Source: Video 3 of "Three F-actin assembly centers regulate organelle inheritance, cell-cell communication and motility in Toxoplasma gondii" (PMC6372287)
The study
The authors disrupt or deplete formins, the proteins that nucleate and polymerise actin in this intracellular parasite, and image actin filaments with a chromobody to test what each of the three formins (FRM1, FRM2, FRM3) contributes.

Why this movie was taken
It is part of the live imaging of F-actin in moving parasites. The tachyzoites are a double knockout lacking FRM2 and FRM3 (FRM1 is still present) and stably express Cb-GFPTy, an actin chromobody fused to GFP (green), which binds F-actin. According to the methods, parasites were grown for 24 h in human foreskin fibroblasts on glass-bottom plates, then stimulated with 5 µM BIPPO, a phosphodiesterase inhibitor used to trigger egress. The host cells carry no marker. Single panel, 100x oil objective on an inverted microscope; the camera rate is given as 25 frames per second, but many frames in the file are duplicates. There is no printed clock or scale bar. BIPPO itself can change the background fluorescence. The text discusses this movie with invading parasites, while the caption says only 'moving'.

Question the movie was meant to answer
Where is the F-actin signal in a parasite lacking FRM2 and FRM3, and does its distribution change as the parasite moves?

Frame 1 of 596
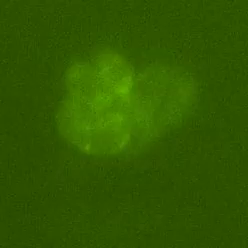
Toxoplasma tachyzoites divide inside a parasitophorous vacuole in the host fibroblast, and actin serves both this intracellular life and their escape. From other work, FRM1 sits at the apical tip and makes the actin that the myosin MyoA drives rearward beneath the plasma membrane, coupled to secreted adhesins, to power gliding. FRM2 works near the Golgi and apicoplast, and FRM3 lies toward the basal end and the residual body that joins sister parasites. With FRM2 and FRM3 gone, FRM1 is the only known formin left. BIPPO should raise cGMP and then calcium, triggering microneme secretion and motility, so the test is where F-actin collects once parasites move.

For now the parasites appear still packed together, as a lobed cluster that is probably one vacuole, with a dimmer neighbouring mass lying out of focus or in a second vacuole. The chromobody is mostly diffuse, which would include unbound probe in the cytosol. It also concentrates in one broader patch within the cluster and in small spots near the edge. These may be local F-actin, but overlapping bodies could also brighten the patch, and parasite polarity cannot be read yet. No filaments bridging the parasites are resolved, though blur could hide them.

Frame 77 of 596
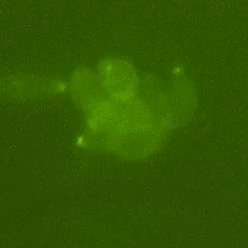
The parasites have begun to leave, and the first one out carries F-actin at its rear that gathered before it moved. At one edge of the cluster a joint patch of chromobody brightens while the bodies are still packed, then splits in two as a tachyzoite slides away and leaves a notch. One half rides at the trailing end of the leaver, so this is probably its basal pole. The other stays on a neighbour. The two rears therefore lay side by side, perhaps where sisters had been joined. The leaver's spot is brightest before it goes and is no brighter once it is out, so gliding itself does not build it here.

A third spot appears later, during the departure, on the far flank, and strengthens while its parasite has yet to move. The earlier broad patch fades. This fits a shared response to BIPPO: in other work BIPPO drives F-actin to the basal end, and this fails without MyoA (PMC6893294). FRM1 is the only known formin left, so neither FRM2 nor FRM3 seems to be needed. No flow along the body is resolved, local assembly remains possible, and focus shifts could exaggerate the brightening.

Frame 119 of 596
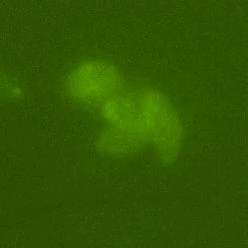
The parasites left in the cluster are now moving too, and their F-actin again appears to ride at the rear. The far-flank parasite's spot brightens by about a third just as the body starts to slide, then trails behind it along the cluster's edge until it is lost where another body overlaps it. The bright spot on the opposite side is drawn inward as its parasite shifts. Both spots are therefore probably basal, which strengthens the earlier reading. The escaped tachyzoite keeps its compact spot for most of its glide, dimming only as it nears the edge of view, so this pool persists during sustained gliding rather than forming only at exit.

A further spot sharpens at the end of an elongated parasite inside the cluster as the bodies slide apart, although rotation into focus could also reveal it. This body comes to lie over the far-flank one, so which of the two forms the outer flank by the end cannot be told. The packed mass has loosened into separate bodies, probably through FRM1-driven motility, but FRM1's role is inferred. By the end the cluster's spots have broadened and dimmed along with the cell outlines, so defocus is likelier than filament disassembly.

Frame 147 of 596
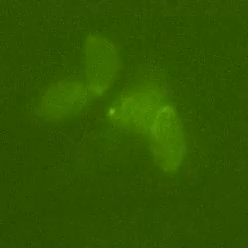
The cluster is breaking up, and F-actin again marks the end that trails. The rounded mass beside the cluster opens into two elongated parasites that point apart. As one advances away, a modest chromobody spot stays at its rear, near the other's inner end. Their bodies look dimmer once apart, so overlap probably made the mass bright. The other parasite shows no clear spot, but it is blurrier. A further parasite, lying along the cluster's open side without a visible spot, fades to a faint haze and has probably dived out of the focal plane.

In the cluster, the spot that had blurred is compact again, at the tapered end of a parasite that has barely moved. This supports defocus rather than filament loss, though renewed accumulation could add to it. The parasite now on the far flank, perhaps not the one that began there, slides a short way outward, and its rear shows a faint curved rim rather than a point. That could be cortical F-actin gathering at the base, or membrane overlap. The basal pool thus varies between parasites, and its brightness does not simply track speed. FRM1 remains the likely source, but no rearward flow is resolved.

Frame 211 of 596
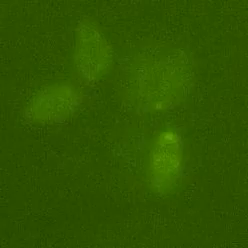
Two separated parasites begin to push forward in a way that suggests entry into a host cell. The far-flank parasite pulls free with its rear F-actin concentrated: the faint rim sharpens into a bright rear spot, spreads into a cap and rounds into a patch. Most of this brightening comes early, and the signal then holds. It persists once the neighbouring body has separated, so membrane overlap no longer explains it. As the rear creeps forward, a blurred, narrower front emerges beyond the bright midbody, whose border lies progressively farther back along the cell, with a paler zone between border and patch. This is what a parasite passing through a junction would show, but tilting could mimic it, since no clear waist is seen.

In the separated pair, the advancing parasite's front third becomes abruptly narrower than the body behind it, and its sides brighten slightly at that step. Its rear spot becomes undetectable, so filament loss cannot be told from defocus. Its partner barely moves.

The cluster parasite whose spot had stayed nearly still now swings and slides away with the spot trailing. This supports a basal identity and suggests its actin pool formed before sustained movement. Its body fades, probably by leaving focus.

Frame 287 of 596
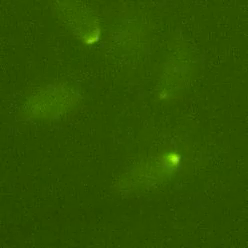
One parasite now appears to be invading, and F-actin marks both the entry site and its rear. In the advancing parasite of the separated pair, a thin band of chromobody crosses the body, brightest at its two sides, and stays in one place while the cell slides forward through it. The body is pinched there, by about a fifth compared with the part still behind, and the front swells again beyond. This is the behaviour expected of the moving junction between parasite and host; in other work F-actin forms a ring there in about three quarters of invasions, with posterior F-actin in all (PMC6893294). No junction marker confirms it here. The basal signal sharpens into a crescent as the rear closes on the band, then the two merge.

The former far-flank parasite probably does the same: its rear slides up to the border across its midbody while the patch intensifies into a dense cap, but tilt and blur hide any waist.

Both pools grow without FRM2 or FRM3. FRM1 probably supplies the filaments and MyoA carries them back; the blurred fronts exaggerate the contrast. The last cluster parasite, advancing slowly as a faint neighbour separates, keeps only a small basal spot. The pair's other member barely moves and shows no cap.

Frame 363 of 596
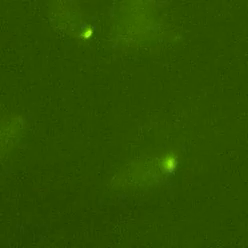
The advance of both capped parasites halts once their rears reach the place where the band or border had stood, as expected when entry is completed. In the parasite that had the crescent, the cap gathers into a dense spot at the rear pole while the body barely advances. This is probably the posterior pool and what remained of the ring drawing together as the junction closes behind the cell, though closure itself is not resolved and tilting could make the rear look narrower. The former far-flank parasite also creeps only slightly with a strong basal spot, which rounds and softens late, probably from defocus. Basal F-actin therefore outlasts the active slide.

Other parasites still glide with much weaker basal signal. The last cluster parasite glides away and swings beside a blurred neighbour, its small basal spot trailing and fading as the whole cell blurs. The pair's other member, still at first, then pivots and leaves with only a faint point at its trailing tip. A large pool is thus not needed to glide; the big ones may instead go with invasion, although blur hides an unknown amount of F-actin in the gliders.

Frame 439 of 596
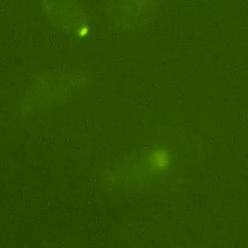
F-actin stays concentrated at the rear of the two slow parasites, while a faster neighbour glides past with little detectable. The parasite that once had the crescent barely creeps forward and its basal spot stays compact, only slightly dimmer. No band or pinch remains on it, which fits a parasite already inside a host cell, with filaments retained or renewed almost as fast as they disassemble; FRM1-made filaments delivered by MyoA remain the likely source.

The former far-flank parasite also edges forward. Its basal signal broadens, tightens and broadens again, ending dimmer. That reversal favours its rear moving in depth over steady filament loss, particularly as the other parasite's spot stays sharp, though some disassembly could be hidden.

A faint tachyzoite, probably the last from the cluster, glides more than its own length between them, swinging as it goes, with a weak point at its trailing tip. Fainter points also lie at its leading tip and on one side of the body for part of the glide, and they move with it. The leading one could be F-actin at the apex, where FRM1 sits, but it is too weak to identify. No pinch marks this parasite. A large basal pool again seems unnecessary for gliding, but the whole body is out of focus.

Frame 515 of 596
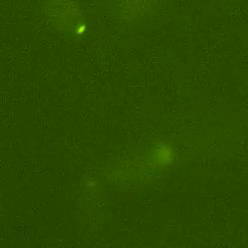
A fast-gliding tachyzoite now shows a clear, compact F-actin spot at its rear. It slides past the former far-flank parasite with a blurred trailing end, which sharpens into a bright point. The point follows the faint body as it advances quickly, slows and turns away, then fades. Such rapid sharpening and fading fits the rear passing through focus better than filaments forming and vanishing. Fast gliders can therefore carry a definite basal pool, and a weak point on a blurred glider is not proof of little F-actin, although this pool remains smaller than those of the slow parasites. Which earlier parasite this is cannot be told; it may be one that had dropped out of focus.

The previous faint glider leaves view with a weak trailing point. The parasite that had the crescent creeps forward with its dense spot intact, as if filaments are retained or renewed there. The former far-flank parasite has stopped advancing: its rear shifts slightly backward, perhaps by pivoting, while its broad signal dims through defocus, bleaching or some filament loss.

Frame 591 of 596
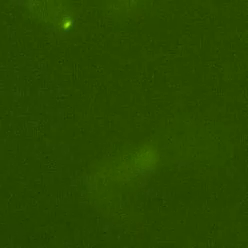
Both slow parasites keep F-actin at their rear to the end of the movie, so the basal pool is durable without FRM2 or FRM3. The parasite that once had the crescent moves forward by more than the length of its dense spot, mostly late; the spot stays compact but dims by about a tenth or more, with flicker. The former far-flank parasite's rear is nearly still at first, then shifts toward its own front, by about a quarter of a body length, as its broad signal dims further. The two shift sideways together, and a blurred neighbour shifts less in the same direction, but the faint fast parasite beside them stays put. Drift of the whole sample is therefore unlikely. Movement of a shared host cell is one possibility, and I cannot be sure gliding resumed.

The fast parasite's small basal point fades from view, and its faint body merges with the blurred front of the far-flank parasite. Defocus explains this as well as filament loss does.

Overall, F-actin shifts from a mostly diffuse signal with small spots to basal pools that precede or accompany movement, and the strongest form in one parasite that appears to invade and another that probably does. FRM1 and MyoA probably build them, but rearward flow is never resolved.

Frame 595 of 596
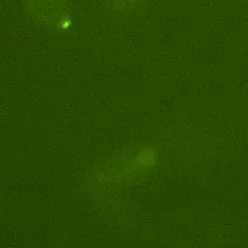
The actin system does not visibly change in these last few frames. The parasite that once had the crescent keeps its dense, compact F-actin spot at the rear pole, and the spot's shift is much smaller than its own length, too small to count as gliding. The former far-flank parasite also stays in place with its broad, dim basal signal, whose slight differences in edge and brightness are no larger than the flicker between neighbouring frames.

So short an interval cannot separate stable filaments from a pool that FRM1 and MyoA keep renewing, nor show whether the dim pool is still losing filaments. It does leave the earlier answer standing: without FRM2 and FRM3, F-actin can still gather and persist at the base of the parasite. Filament turnover at the base and the route by which filaments arrive there remain unresolved.

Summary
*Toxoplasma* tachyzoites leave their vacuole by gliding and use the same motor to enter a new cell. From other work, FRM1 makes F-actin at the apex and MyoA drives it rearward, coupled to secreted adhesins. BIPPO should trigger this through cGMP and calcium. Times are frame numbers, because duplicate frames make real seconds uncertain (about 500 of the 596 are distinct; the file plays for about 24 s at 25 frames per second).

At frame 1 the parasites, lacking FRM2 and FRM3, are packed together with mostly diffuse chromobody and a few small spots. By about frame 40 compact spots brighten at their ends, before any leaves. By frame 77 one slides out with its spot trailing, and by frame 147 the others are separating. From about frame 212 to 270 one parasite slides forward through a stationary, slightly pinched band of F-actin, as in invasion. Its rear meets the band by about frame 287, carrying a strong crescent that gathers into a dense spot lasting to frame 595. A second parasite probably does the same, and its pool later broadens and dims, at least partly through defocus. Other gliders show only small or undetectable basal points. FRM1 and MyoA probably build the pools, but no rearward flow is resolved.

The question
The movie answers partly. In parasites without FRM2 and FRM3, F-actin can concentrate at the rear, identified as the end that trails during movement. The distribution changes from mostly diffuse to basal, but several spots form before their parasites move (frames 34–77), so stimulation rather than movement may start it. The largest pools grow as two parasites push forward, one of them very probably invading, where F-actin also marks the apparent junction. Not every glider shows a large pool, and defocus prevents fair comparison of amounts. The movie has no control of its own; the paper's movie of RH parasites with intact formins (Video 1) also shows small basal spots, so basal F-actin is not peculiar to the knockout. Without FRM1 depletion, FRM1's role is inferred.

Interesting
1. A band of F-actin stays fixed while a parasite slides through it, pinched by about a fifth (frames 212–270). This looks like the F-actin ring seen at the junction in other work (PMC6893294), here without FRM2 or FRM3. Confidence is fairly high for this parasite and moderate for the second, which lacks a clear waist. A junction marker such as RON4 would test it, and FRM1 depletion would test the ring's source.

2. The crescent merges with the band and becomes a compact spot (frames 287–363) that persists. The posterior pool and ring may be drawn together as the junction closes, then retained or renewed. I am confident of the shape change but not its cause, since tilting could add to it. Photobleaching the spot would measure turnover, and MyoA depletion would test transport.

3. Two neighbouring rears brighten as one joint patch before one parasite leaves (frames 34–44), and a third spot strengthens on a parasite that has not yet moved (frames 57–77). A basal store may be triggered by calcium signalling before gliding, or remain from the connection between sisters. Confidence is moderate, because focus shifts could contribute. Imaging before and after BIPPO, with and without FRM1, would test its origin.

